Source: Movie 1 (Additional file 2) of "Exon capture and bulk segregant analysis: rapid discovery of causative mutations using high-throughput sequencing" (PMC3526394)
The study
The authors combine sequencing of captured exons with pooled mutant and wildtype embryos to look for the genes behind two recessive Xenopus tropicalis mutants, ruby and grinch, both of which develop edema. They also examine the mutants' phenotypes, including fluid flow over the skin.

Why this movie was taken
It is the wildtype control for the epidermal flow assay, to be compared with movies of grinch mutants and of mutants injected with mRNA. A live wildtype embryo sits dorsal side up in a wedge cut in agarose; single panel, dorsal view, anterior to the right. The red material is 5 µm polystyrene beads released dorsally into the liquid as tracers of flow at the body surface; it is not a fluorescent marker of cells or cilia. The epidermis carries multiciliated cells, but individual cilia are not labelled. Colour video from a Canon EOS 5D Mark II camera. The embryo's stage, the frame interval, playback speed and scale are not given.

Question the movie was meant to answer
Do the beads move over the surface of a wildtype embryo and, if so, where, in which direction, and how do the left and right sides compare?

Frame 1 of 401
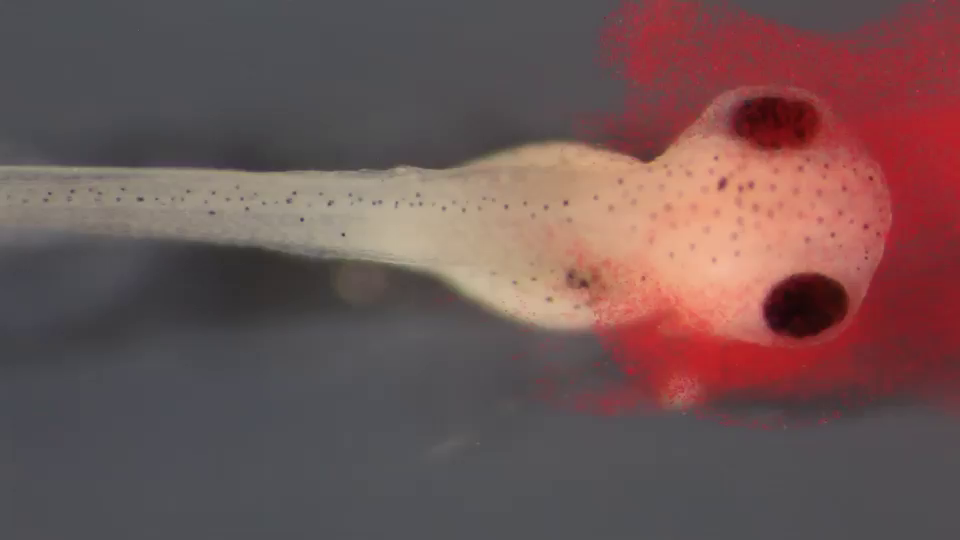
This wildtype *Xenopus tropicalis* embryo wears a skin that pumps water. In *Xenopus* embryos generally, multiciliated cells scattered among mucus-secreting and ion-transporting epidermal cells each carry many motile cilia. Planar polarity aligns their beating, so together they drive fluid over the body, broadly from head to tail and from dorsal to ventral, which probably clears debris and refreshes the water at the skin. No cilia can be resolved here; the 5 µm beads report only the flow, and the grinch embryos will be judged against this pattern.

The embryo has reached a late tailbud or early tadpole stage, judging by its pigmented eyes, melanophores dotted over the head and dorsal midline, and long slender tail. Its trunk flanks bulge only modestly, with no obvious swelling from edema.

The beads form a dense cloud in front of and beside the head, and some overlie the right side behind the eye and reach the anterior trunk, while the left flank and the tail are nearly clear. That imbalance may simply reflect where the beads were released or a slight tilt of the body, so a single frame cannot show ciliary transport. Steady tailward displacement along the skin, faster than in the surrounding liquid, would support it.

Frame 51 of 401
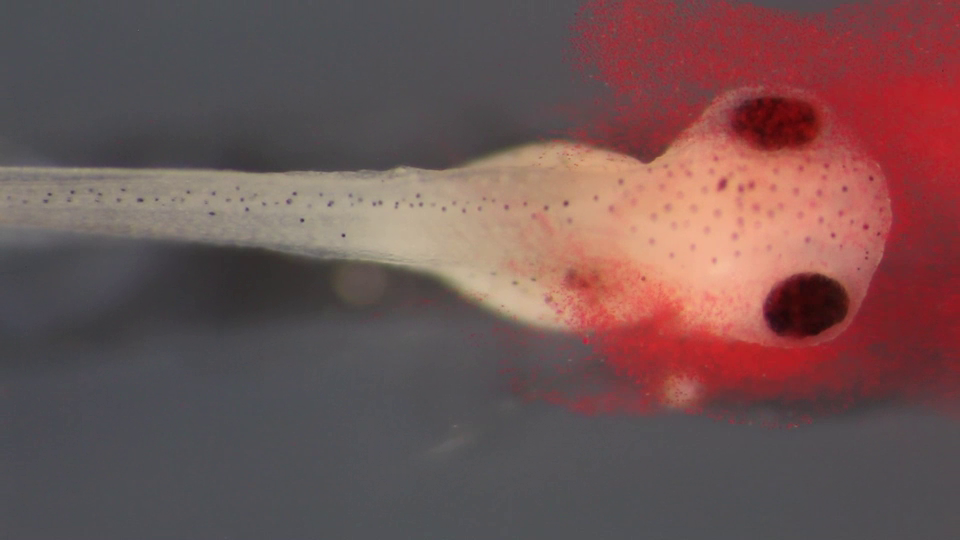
The embryo's surroundings are now flowing tailward, as ciliary pumping predicts, though the skin cannot yet be named as the only driver. The embryo itself stays still, with its melanophores fixed, so the beads' advance is real movement of fluid past the body. On the right, beads behind the eye have spread back over the anterior trunk, veiling the dark pigment patch there and thinly reaching toward the midline. On the left, the first scattered beads appear over the shoulder of the trunk, which was nearly clear before.

The advance is gradual. The cloud's rear edge in the liquid beside the left eye has also slid tailward, by a distance roughly comparable to that over the right flank. Multiciliated cells could drag this neighbouring water along, but residual momentum from the bead release could also carry it. The heavier load on the right still probably reflects where beads were released, so it does not show stronger ciliary beating on that side.

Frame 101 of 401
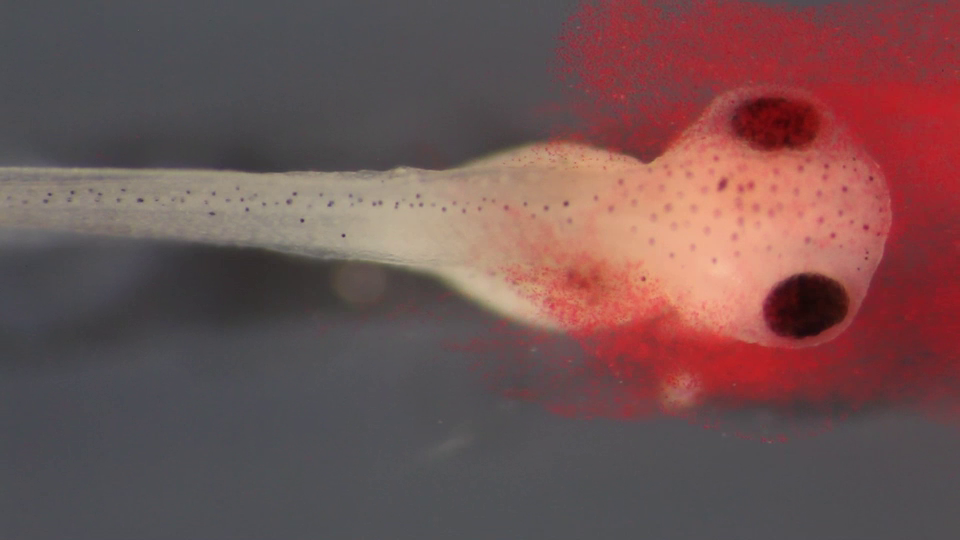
The skin now looks more convincingly like a pump, because water close to the body is outrunning water farther away. Beads beside the right trunk have advanced tailward, with a thin stream reaching past the trunk toward the tail base. Those hugging the left trunk have also moved back, while the cloud's rear edge farther out on the left has crept only a short way. That contrast updates the roughly equal advance I noted earlier. It is what multiciliated cells dragging a surface layer would produce, and it fits less well with leftover momentum moving everything together, though the agarose wedge could also channel flow near the body.

On the right flank, bead cover has spread tailward beyond the dark pigment patch, while the skin just behind the eye and the eye itself look clearer. The beads are therefore probably being carried along rather than simply settling. More specks also cross the left shoulder, so both sides show transport, but their unequal bead supply still prevents comparing ciliary strength.

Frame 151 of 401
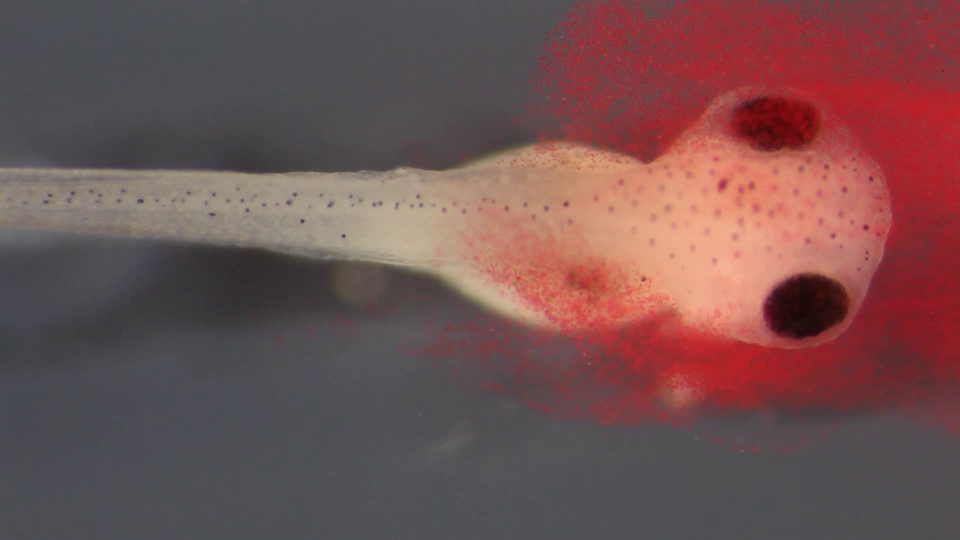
The skin's tailward current persists without an obvious stall, which favours a continuing drive such as ciliary beating over a push left from bead release. On the right flank, beads advance steadily past the pigment patch toward the trunk–tail junction, in a band slanting up toward the midline. Skin behind the right eye holds fewer beads, so this patch is still being transported rather than simply growing by settling.

Beside the right trunk, the bead front also moves back and a sparse stream extends farther along the tail base. The left cloud's outer edge creeps back by roughly half as much, while beads thicken slightly over the left shoulder and eye. Multiciliated cells on both flanks are therefore probably pumping in the same direction, with viscosity spreading their pull outward. A weak background drift could still contribute. The tail's dorsal surface remains essentially free of beads, so its flow is untested.

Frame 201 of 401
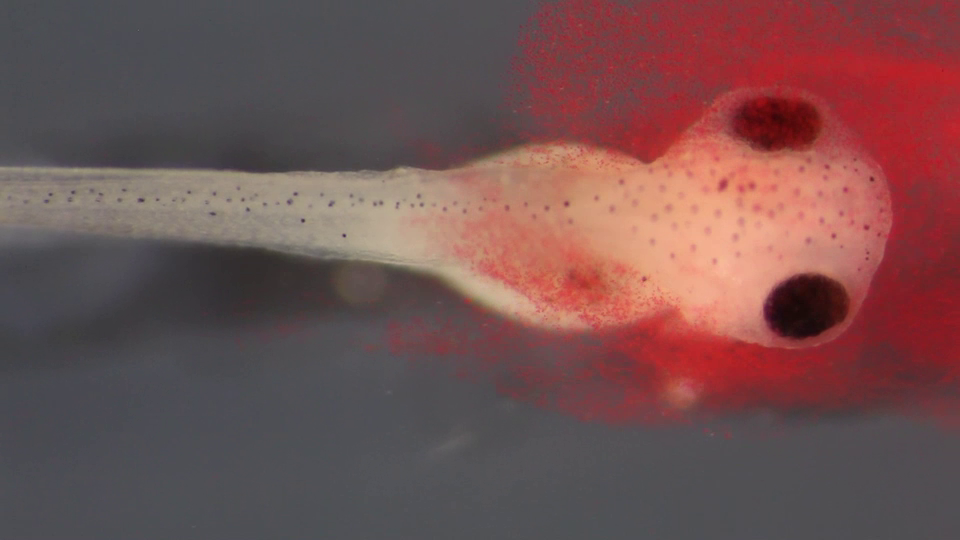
The skin's tailward current now carries beads to the trunk–tail junction. On the right, the sheet over the flank has moved past the pigment patch onto the tail base, where a thin haze reaches and slightly crosses the dorsal midline, while few beads remain just behind the right eye. The stream beside the right trunk has also advanced, with no visible stall or reversal.

This path slants toward the midline, with flank beads heading roughly 35° off the body axis, whereas flow in *Xenopus* embryos generally also runs ventrally. Water probably converges here as the trunk narrows into the tail; the haze's blur suggests some beads ride above the skin.

Water far from the left trunk behaves differently, because it rocks back and forth. Outer beads reverse direction several times, yet end about as far back as those on the right flank. Beads dotting the left shoulder never turn headward, and move nearly as far as the right-flank beads with only small changes of speed. The skin therefore probably adds a steady pull under an unsteady background motion, so the outer cloud's net position at any one moment is a poor guide to the drive. Ciliary pumping remains the likely source of the steady part.

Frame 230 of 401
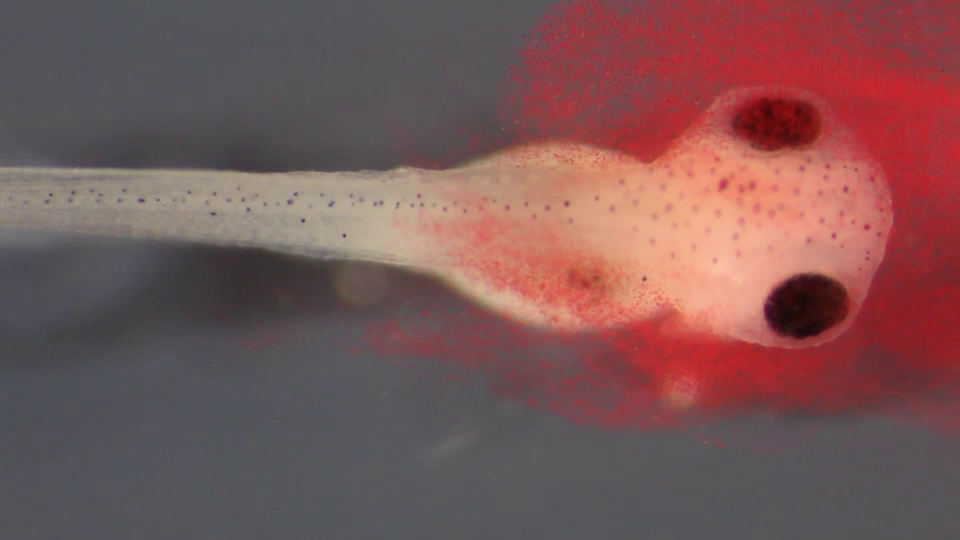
The skin keeps driving water tailward on both sides, while water farther out only rocks. On the right flank, the bead sheet's front has slid a short way farther onto the tail base and cover over the flank's anterior end thins, so beads are leaving there as well as reaching the posterior flank. The pigment patch itself is still well covered. The stream beside the right trunk advances about twice as far as the flank beads.

The left shoulder's sparse beads also move steadily tailward, nearly as far as those on the right flank and without turning back. The left outer cloud swings tailward and headward several times and ends almost where it began, with its part farthest from the body slightly headward. A uniform drift cannot produce steady advance beside the skin while the outer water makes no net progress. Multiciliated cells pulling a thin surface layer would produce it, although some of the background swing still reaches beads near the body.

The two flanks thus show the same direction and similar bead speeds here, but beads at different heights above the skin prevent reading that as equal ciliary strength.

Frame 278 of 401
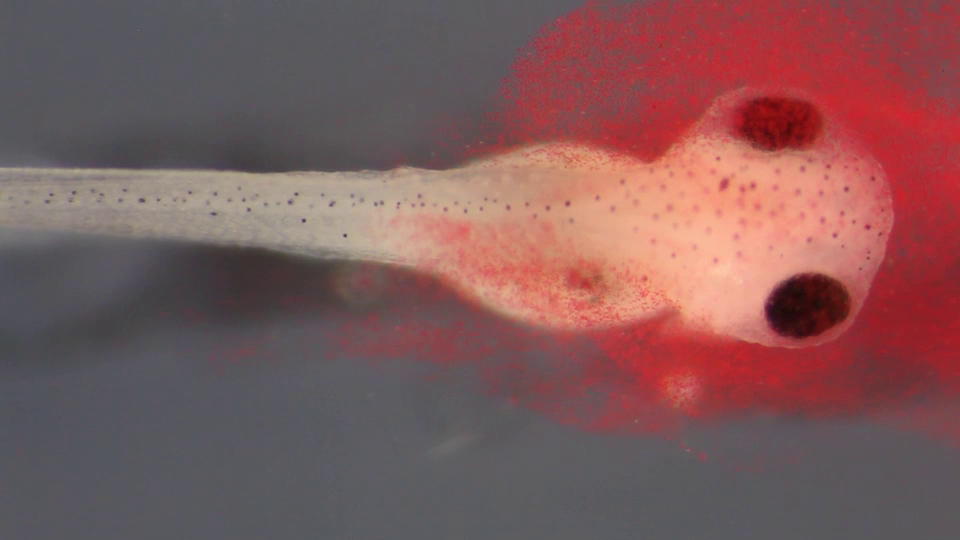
The skin is still moving water tailward, beneath outer water that rocks without getting anywhere. On the right flank, the bead sheet's front creeps farther onto the tail base while its cover over the anterior flank stays thin and speckled. The stream beside the right trunk advances somewhat farther, with sparse beads ahead of it alongside the tail.

On the left, shoulder beads move steadily tailward by about three-quarters of the right-flank distance, and sparse beads beside the tail base move at least as far as the right-flank beads. The outermost cloud swings both ways and finishes close to where it started. These swings are shared through the fluid and weaken toward the skin, where the net motion stays tailward. Multiciliated cells dragging nearby water would account for that steady component; the alternating swings do not look like a sustained return current, and probably come from disturbance of the dish, although convection is possible.

Beads thicken over the left eye, so that side is still being supplied, but the left shoulder remains sparsely covered and bead height is unknown, so relative ciliary strength stays open.

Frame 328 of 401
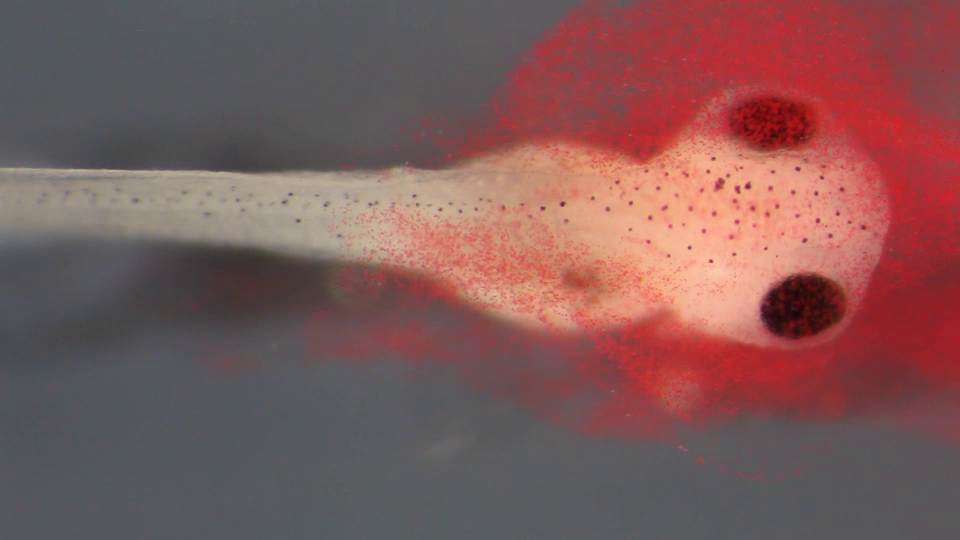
The skin's tailward transport continues, but most of the sudden change on the head comes from refocusing to a higher plane, not a burst of ciliary activity. The head melanophores sharpen as individual beads resolve over the crown and both eyes, with no matching surge in bead travel. My earlier reading that the right eye and the skin behind it were nearly clear now looks too strong, because sparse beads there were probably blurred.

On the right, resolved beads reach farther along the tail base and cross the dorsal midline. Refocusing exaggerates that gain, but the stream beside the trunk also moves modestly tailward past fixed debris. Beads at the tail base are sharper than the tail's melanophores, which supports fluid carrying them above the skin. On the left, sparse beads beside the tail base edge back while the outer cloud barely moves. Both sides therefore still fit ciliary drag near the body, although drift at different depths remains possible.

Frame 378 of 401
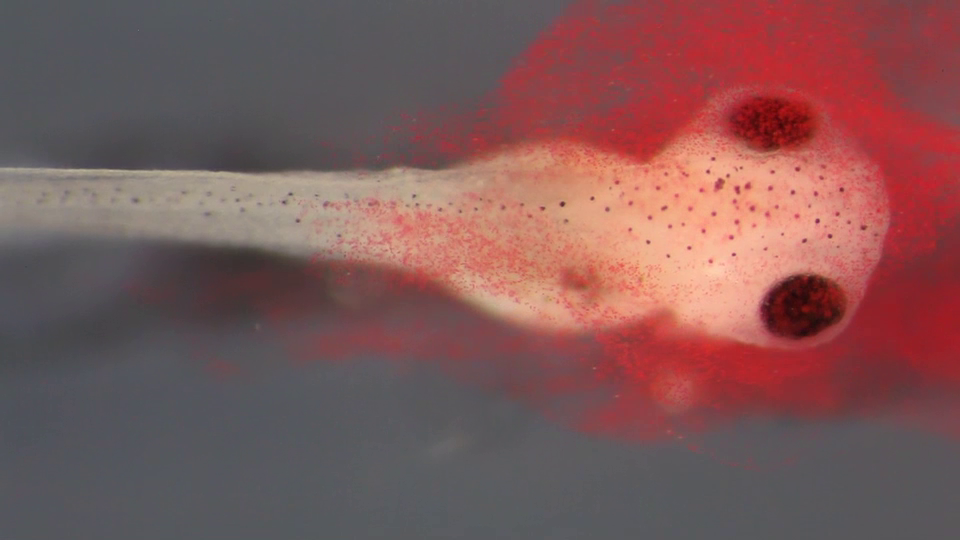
The embryo's skin current now reaches clearly onto the front of the tail, and with focus nearly steady this gain is real transport. The bead sheet from the right flank extends farther along the tail base, its leading beads lying at or near the dorsal midline. That begins to test the tail surface, although these beads may still ride above the skin.

On the left, beads close to the tail base also move tailward, by about the same distance as those on the right. The outer cloud again swings both ways and makes only a small net tailward gain, roughly a third of theirs. This near-body motion on both sides fits cilia beating in the same polarity on each flank better than a uniform drift, but differences in bead number and height leave relative strength unresolved.

The right eye gradually gains beads as the anterior flank keeps its sparse cover, so the head is probably still receiving beads from the cloud ahead. Settling could contribute there.

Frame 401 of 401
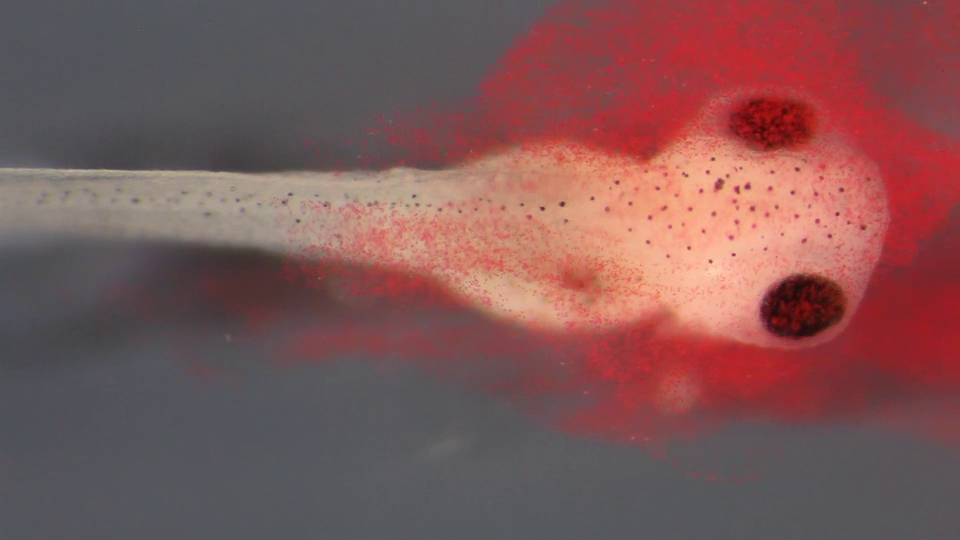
The embryo's skin is still carrying water tailward at the end of the movie, with no sign of the current running down. On the right, beads spread a little farther over the front of the tail, and the stream beside it advances too. Left-sided beads near the tail base move back by at least as much. The head gains no clear extra cover; if anything, beads over the crown become sparser, while the snout stays well supplied from the cloud in front.

The left outer cloud now surges tailward as well, slightly farther than beads near the body. Water on the outer right speeds up at the same time, and the left shoulder, closest to the skin, speeds up least. This looks like another swing of the rocking background, seen repeatedly before, rather than ciliary pumping suddenly gripping a wider volume. The steady near-skin motion that continued when the outer water stood still or reversed remains the better evidence for a drive at the surface.

Overall, wildtype beads travel head to tail on both sides. The heavier right-sided dorsal track probably reflects bead supply or body tilt, so ciliary strength cannot be ranked. Embryos lacking this flow under the same conditions would best separate pumping from drift.

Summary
The larva's skin appears to work as a distributed pump. In *Xenopus* generally, planar-polarised multiciliated cells beat together with their effective stroke toward the tail [PMC4741028], and viscosity spreads their pull outward; here only the beads report the result. With the body still, beads at frame 1 surround the head and reach the right anterior trunk. Water in front of the snout parts around the head, running fast around its right side. By frame 101 beads cover the right flank past the pigment patch, and a few dot the left shoulder. By frame 230 the right-flank front reaches the tail base while cover over the flank's anterior end thins, so beads are being carried through. At frame 328 refocusing sharpens beads and exaggerates their spread, but by frame 401 they lie over the front of the tail and scattered left-sided beads have reached beside the tail base. Transport therefore shows no sign of running down. Water far from the body rocks back and forth, most plainly after about frame 100, and its net tailward travel over the movie is a little over half that of beads on the right flank. Beads on the left shoulder and right flank feel these swings only weakly and keep advancing even when the outer water stops or reverses, which points to a drive at the surface. Real times cannot be given because the frame interval is unknown.

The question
Yes: beads move from head to tail over or just above the skin on both sides. On the right they run along the flank, then obliquely toward the dorsal midline and onto the front of the tail (frames 1, 101, 230 and 401). On the left they move the same way, first over the shoulder (from frame 51) and later beside the tail base (frames 328 and 401). Left-shoulder beads travel at about four-fifths to nine-tenths of the right-flank tailward speed. The right dorsal track is much denser, but it started with more beads on that flank, and bead heights differ, so the comparison supports a shared direction and similar speeds, not a ranking of ciliary strength. Most of the tail remains untested. A uniform background drift cannot explain steady motion beside rocking water. The companion movies agree: in the grinch mutant the bead heap stays in front of the snout, and in each mRNA-injected mutant beads stream mainly past the injected side. Those embryos differ in shape, and the mutant's beads may have settled, but side-specific flow is hard to explain without a skin-based drive.

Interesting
First, the right-sided track bends toward the dorsal midline. Individual flank beads already move about 30° off the body axis in the first fifty frames, before the front reaches the narrowing trunk. Local ciliary polarity or converging flow could cause this, although agarose channelling or body tilt could too. I am confident of the path, not its cause. Mapping ciliary orientation and tracking beads in three dimensions, with the wedge reshaped, would test it.

Second, bead cover passes along the right flank like a wave, peaking at its anterior end near frame 76, over the pigment patch near frame 201 and at mid-flank near frame 254, and thinning behind. Much of the skin there may release particles rather than trap them, perhaps because cilia and mucus keep the surface clear. I am fairly sure of the passage, but falling supply would also thin the cover and beads may never have touched the skin. Imaging labelled mucus beside the beads would help.

Third, the left eye carries more visible beads than the right throughout. Beads over it keep moving tailward and sway with the outer water, so many are probably suspended above the eye rather than settled on it, and supply or tilt is the simplest explanation; my confidence is low. Releasing beads symmetrically and focusing on the eye surface would test it.

